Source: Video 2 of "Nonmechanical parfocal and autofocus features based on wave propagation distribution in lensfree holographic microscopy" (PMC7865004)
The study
The authors build a lensless holographic microscope (467 nm blue LED, 100 µm pinhole, monochrome CMOS sensor) that fits inside an incubator. Software reconstructs each hologram at different heights and picks the sharpest one, which also gives the object's height (z) above the sensor. They test it on a resolution target and on cultured cells.

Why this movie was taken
It tests the tracking on living human neuroblastoma cells (SH-SY5Y line, label-free, no drug treatment) in a dish in the incubator. Left: greyscale light intensity image, no fluorescence; it appears to be the reconstructed image, but the panel is not labelled and the paper says the videos hold both raw and reconstructed data. Rings around objects are diffraction or reconstruction artefacts. Right: 3D plot of the tracked position as a green line, x, y and z in mm. Exposure was 0.1 s per frame; the frame interval is not stated. No clock or scale bar.

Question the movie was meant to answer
How does the tracked cell's position change in x, y and z over time, and does its image stay in focus?

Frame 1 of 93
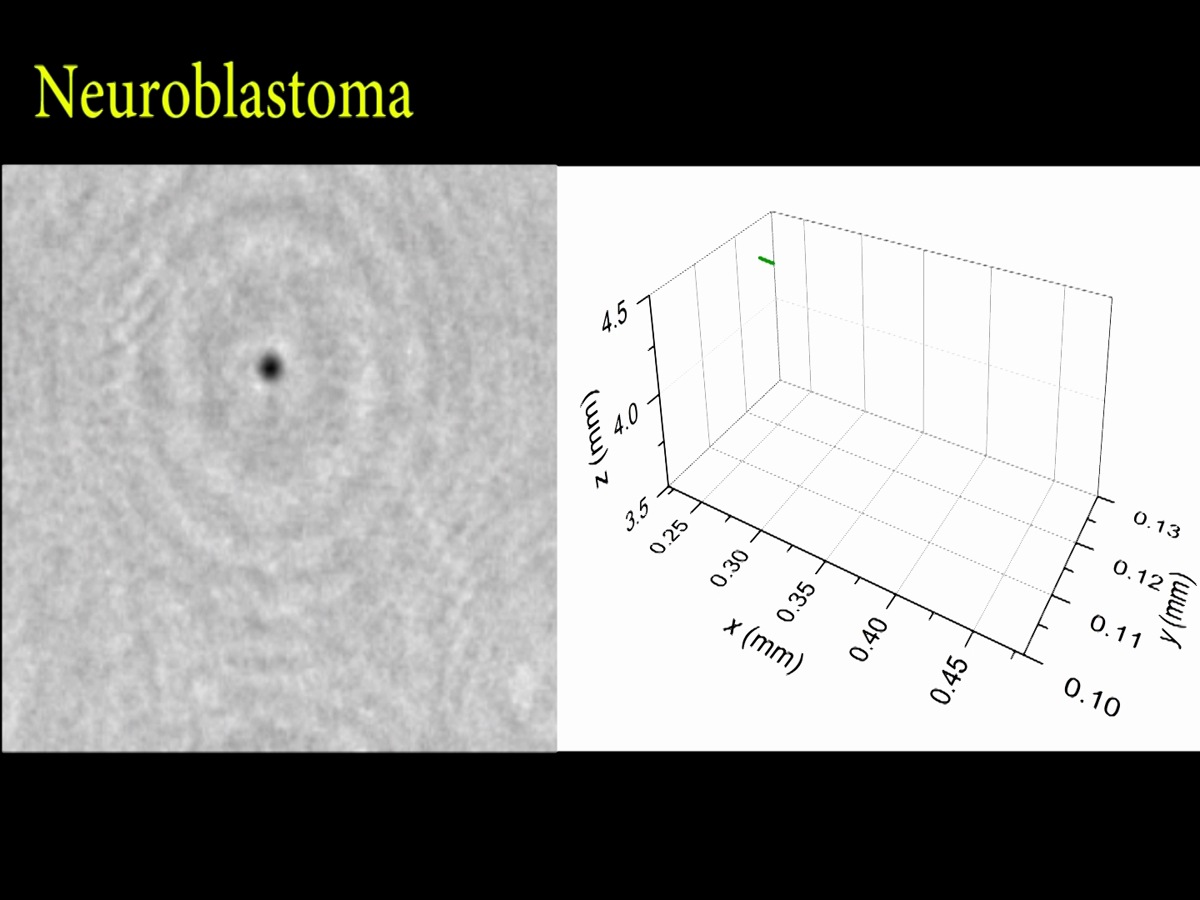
The system is a single SH-SY5Y cell, a human neuroblastoma line derived from a bone-marrow metastasis, kept in culture medium in an incubator. In culture, these cells grow as a mix of attached and floating forms. Attached cells grip the dish through integrin adhesions, pull on them with actin and myosin, and extend short neurites. Detached cells lose those anchors, and cortical tension rounds them up. A floating cell has no swimming machinery, so gravity, buoyancy and fluid flow move it; being slightly denser than medium, it normally sinks at micrometres per second, far faster than an attached cell crawls. The experiment follows the cell's position in three dimensions, so the path should help separate crawling from passive transport.

At the start, the cell is compact and nearly round, with no visible neurites or flattened edge and no neighbour touching it. This fits a detached cell in suspension, though fine processes could lie below the resolution. Its sharp, dark body is where the cell scatters and refracts light, so it appears well focused. The track has only a short segment, in the upper part of the plotted height range, probably a little above 4 mm from the sensor. One frame cannot establish the cause of movement, or whether the cell is healthy.

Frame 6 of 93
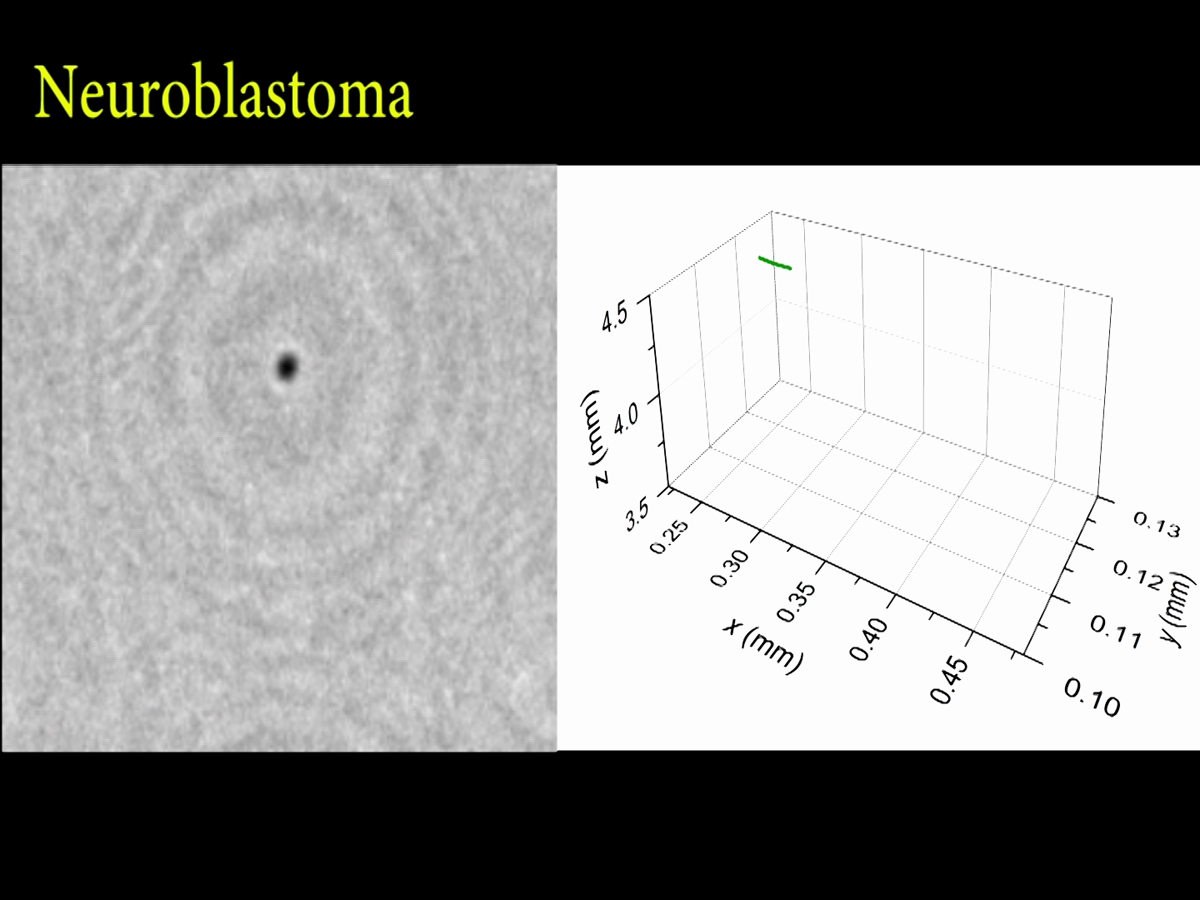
The cell has been carried sideways as a whole, by about its own diameter (roughly 14 µm), while staying compact and unspread. The track lengthens mainly along x by 10 to 15 µm, with no clear change in height. That favours passive drift in the medium, perhaps from convection or residual flow. An attached cell would normally crawl by extending a leading edge and retracting its rear, and neither is visible here. Crawling cannot be excluded, though, because the real time between positions is unknown. The move appears as one update after a still image, probably a new measurement rather than a lurch by the cell.

Sinking is not ruled out either: the height axis spans a millimetre, so a fall of a few micrometres would not show. The body stays sharp. Its oval outline is mostly the display: the picture is stretched about 1.3-fold across the path, as the oval diffraction rings show, and without that stretch the cell is close to round.

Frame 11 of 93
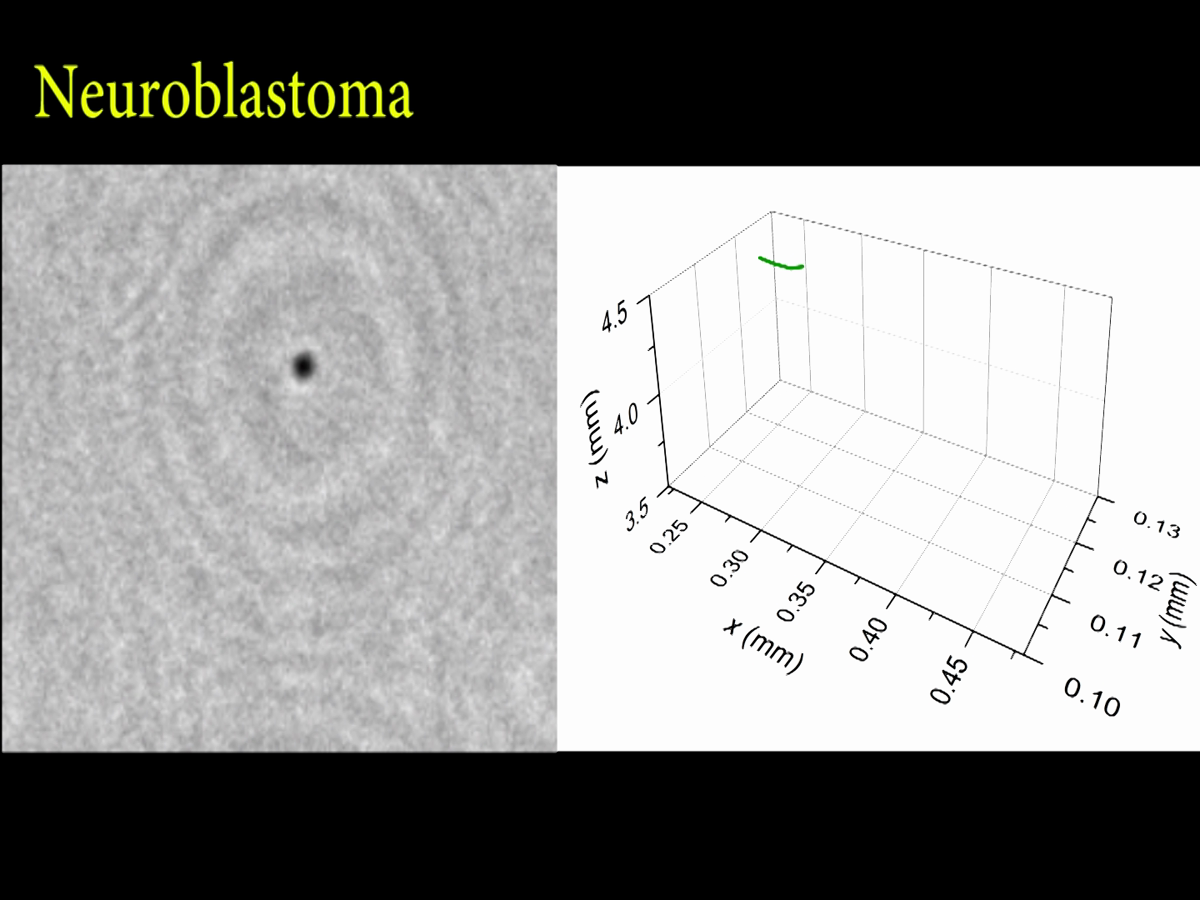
The cell keeps drifting in the same direction, moving again by about its own diameter, with the new track segment adding 11 to 13 µm along x. Two similar steps in one direction fit steady carriage by the medium better than random diffusion, which should be very weak for a cell this large. A persistently crawling cell could also hold its heading, but this one still shows no spread front or trailing tail. Once the stretch of the picture is allowed for, its body is nearly round, so its outline gives no sign of spreading or of a front-to-rear axis.

The track bends slightly upward. The cell's sideways drift in the image is well under a micrometre per step and would tilt the line down, so the bend is better read as a rise of about 40 µm in measured height. A passive cell denser than the medium cannot climb by itself, so weak upflow or scatter in the autofocus is likelier. It remains in focus.

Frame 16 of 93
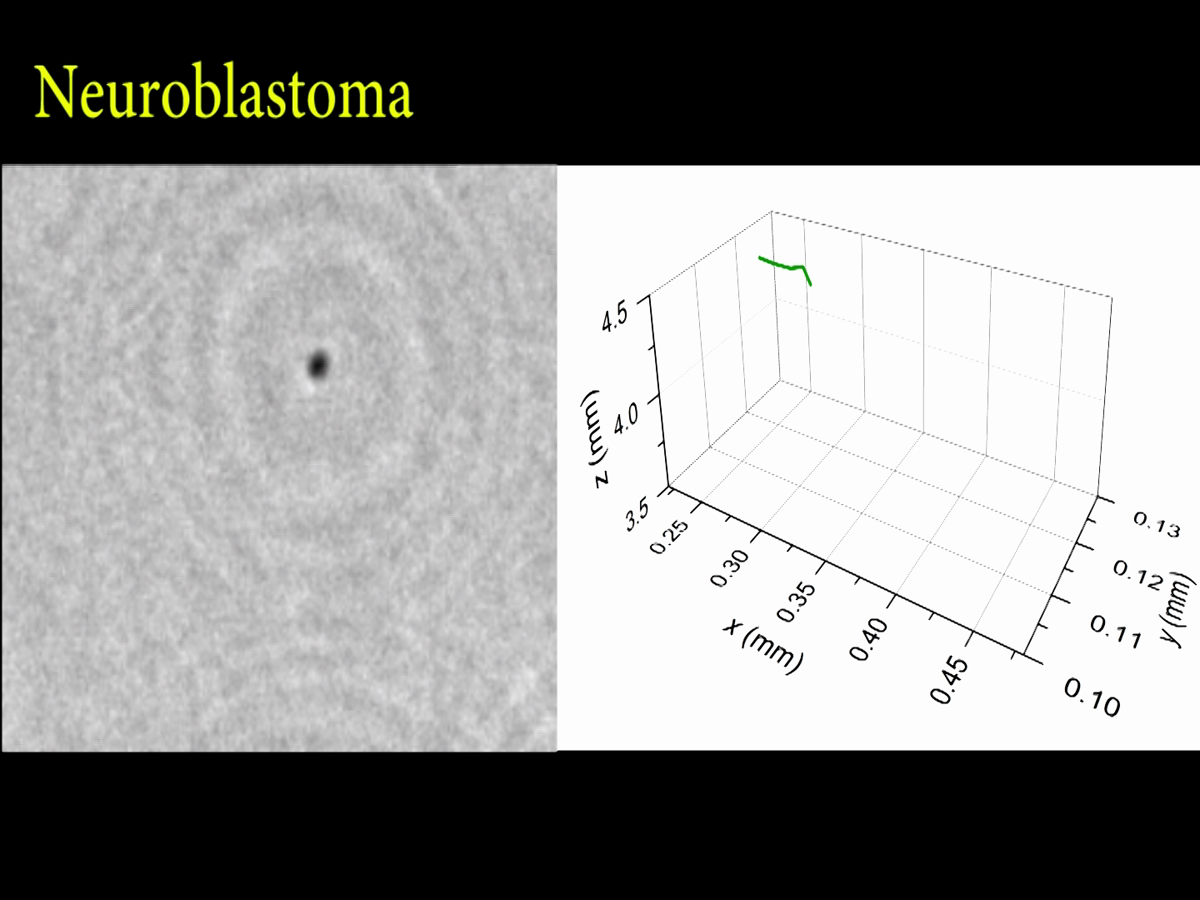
The medium is still carrying the cell along x, and its measured height steps down, but this mostly undoes the small rise before it. Once the slight drift across the path is allowed for, the bend is a fall of about 40 to 70 µm alongside roughly 9 to 13 µm in x, leaving the cell within a few tens of micrometres of its starting height. An up-then-down pair of this size looks more like autofocus scatter than the start of sinking, which would not follow a rise. A crawling cell could not leave a flat dish at all, but one such step does not by itself prove suspension.

The cell stays dark and sharp. It looks narrower and tilted on the display, but without the stretch it is about 13 by 15 µm, as before, so it is neither spreading nor extending neurites; a slight tumble remains possible.

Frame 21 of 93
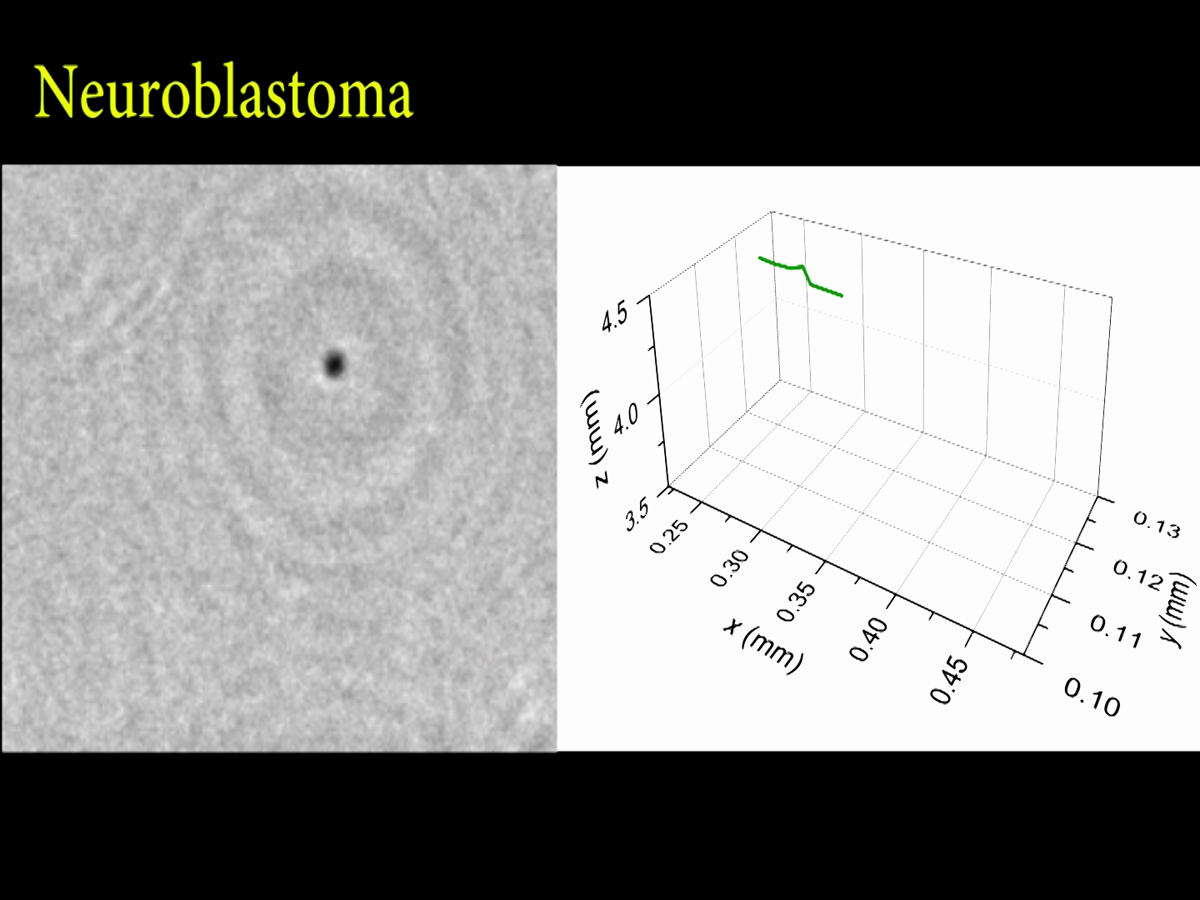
The medium carries the cell on along x at nearly constant height. The new track segment adds about 25 µm, roughly twice the earlier steps, and runs parallel to the x axis; any change in height is within about 20 µm. Doubling with no change in direction could be faster flow, but a longer interval or a missed measurement would look the same.

The cell's image itself moves about 13 µm, an ordinary step of about one diameter, so image and plot do not agree update by update.

The height remains close to where it began, so no settling is resolved. The cell looks sharp, compact and nearly round once the picture's stretch is allowed for, with no spread edge or neurite.

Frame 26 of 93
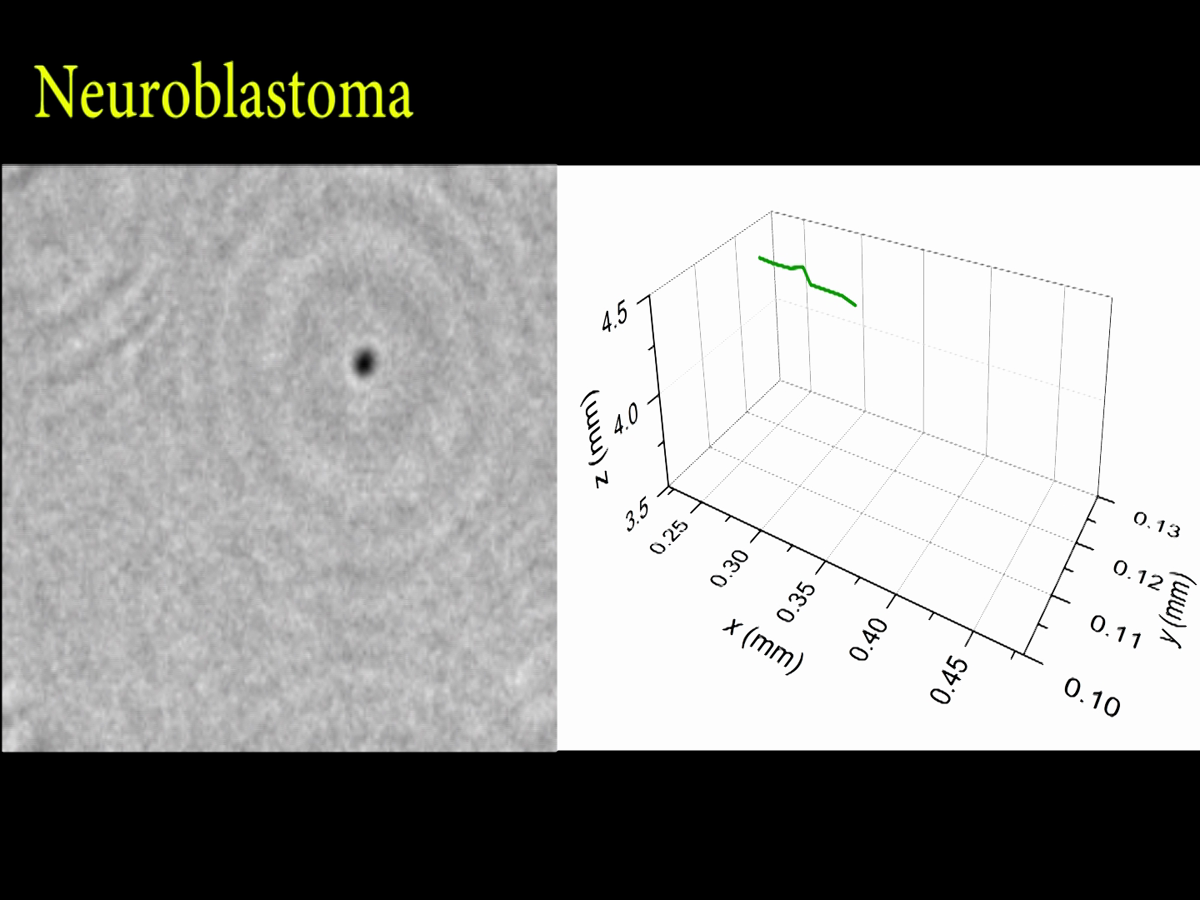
The cell is still being carried along x as a compact body, at no clearly changed height. Its image advances about 25 µm, nearly twice its diameter and twice its previous steps, with about 1 µm across that direction. This matches the previous, doubled track segment and not the new one, so the image lags the plot by one measurement. It shows no leading edge, tail or neurite, so passive transport in the medium remains the best explanation.

The track adds 12 to 14 µm along x, back to its usual step, and bends slightly downward. With the small drift across the path included, that is a fall of only 10 to 20 µm, within the scatter of the measured height. The brief return to an ordinary step suits a missed measurement better than a burst of flow.

The cell remains sharp, with no change beyond slight tilting.

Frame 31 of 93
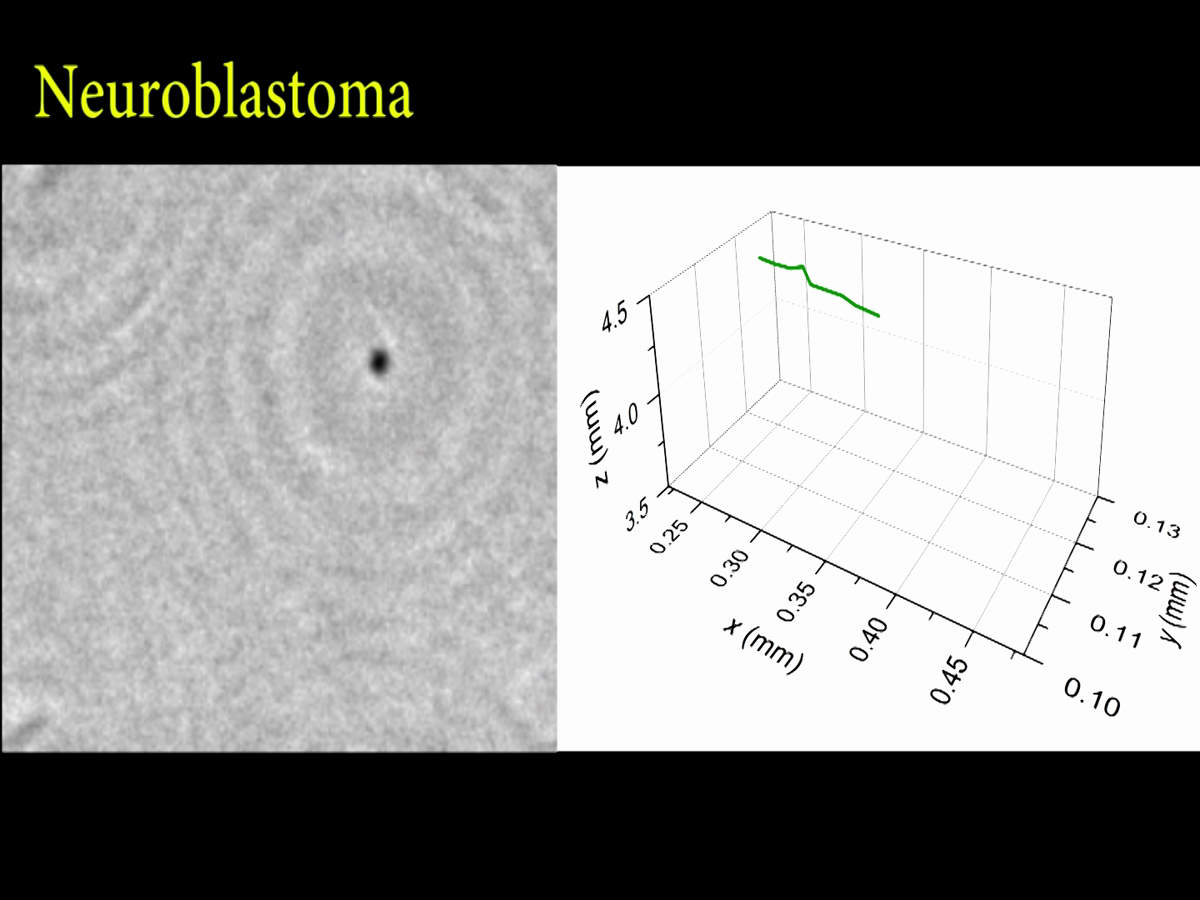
The medium is still carrying the cell along x as one compact body. The image step is about 12 µm, a little under one diameter, with less than 1 µm across that direction; with the one-measurement lag, it matches the track's previous short segment. The new track segment adds 21 to 24 µm, again about twice the usual step.

It slopes slightly down on the plot, but drift across the path tilts the line that way, and once that is allowed for the cell shows no fall and perhaps a rise of 20 to 40 µm, within scatter. So the cell is travelling almost level. Either its weight is offset by gentle upflow or the real time elapsed is too short for settling to show.

Matching the image to the plotted axis puts the cell's diameter near 14 µm, plausible for one rounded SH-SY5Y cell. It stays sharp, and a faint bright streak beside it is probably diffraction, not a neurite.

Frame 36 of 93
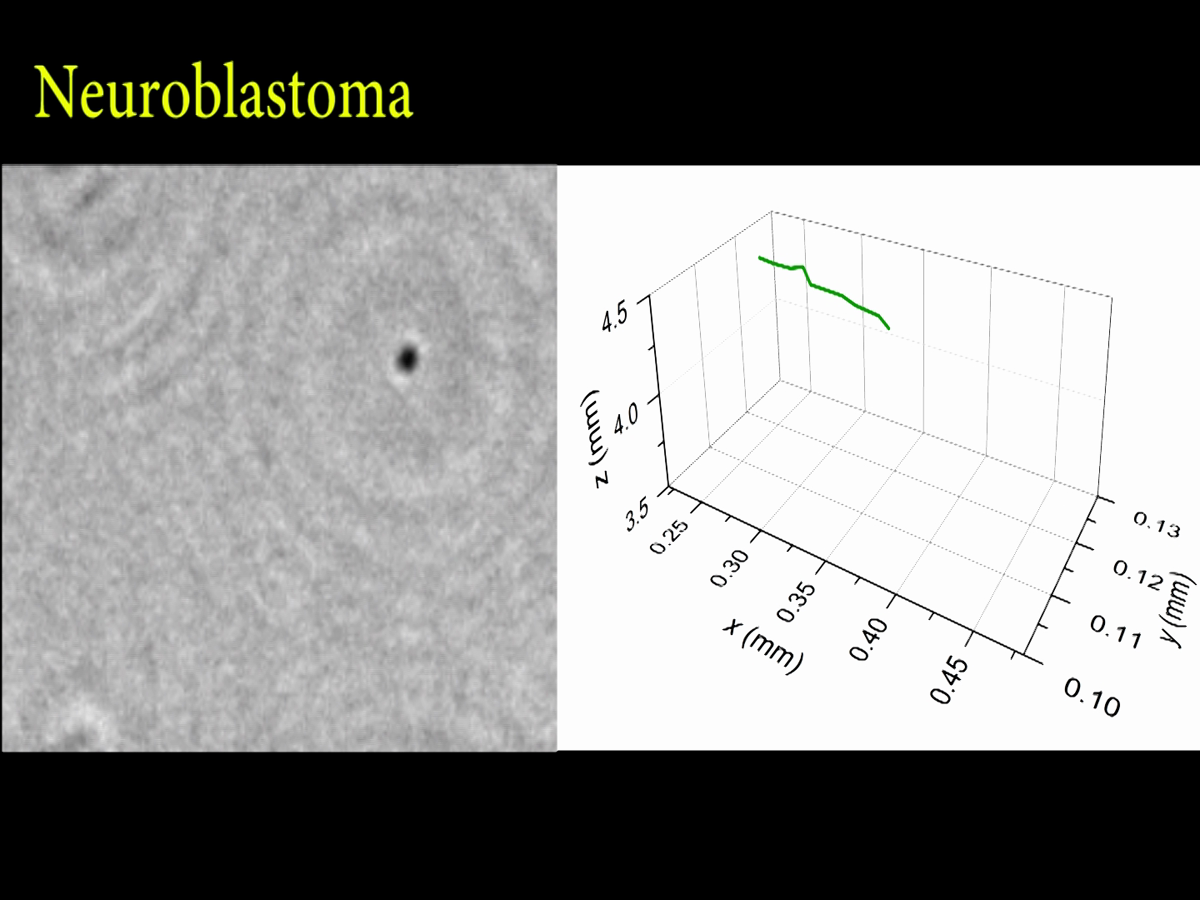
The medium carries the cell along x, still at nearly the same height. The new track segment is short and looks steep, but much of its slope comes from the cell's drift across the path, close to 1 µm in y; the remaining fall is about 10 to 30 µm, within the scatter of earlier readings. It adds 10 to 12 µm along x, an ordinary step after a doubled one, so the cell has not clearly slowed.

The cell's image moves about 24 µm, close to twice its diameter, and 1.7 µm across its path, matching the track's previous doubled segment. Two blurred, out-of-focus bodies have entered the field, perhaps other cells or debris, and one can be followed moving in the same direction by about 40 µm over the same update. Crawlers would not normally share a heading, whereas moving fluid would push them all the same way.

The cell remains compact and sharp, without neurites. Its brighter rim is more likely a reconstruction change than membrane protrusion.

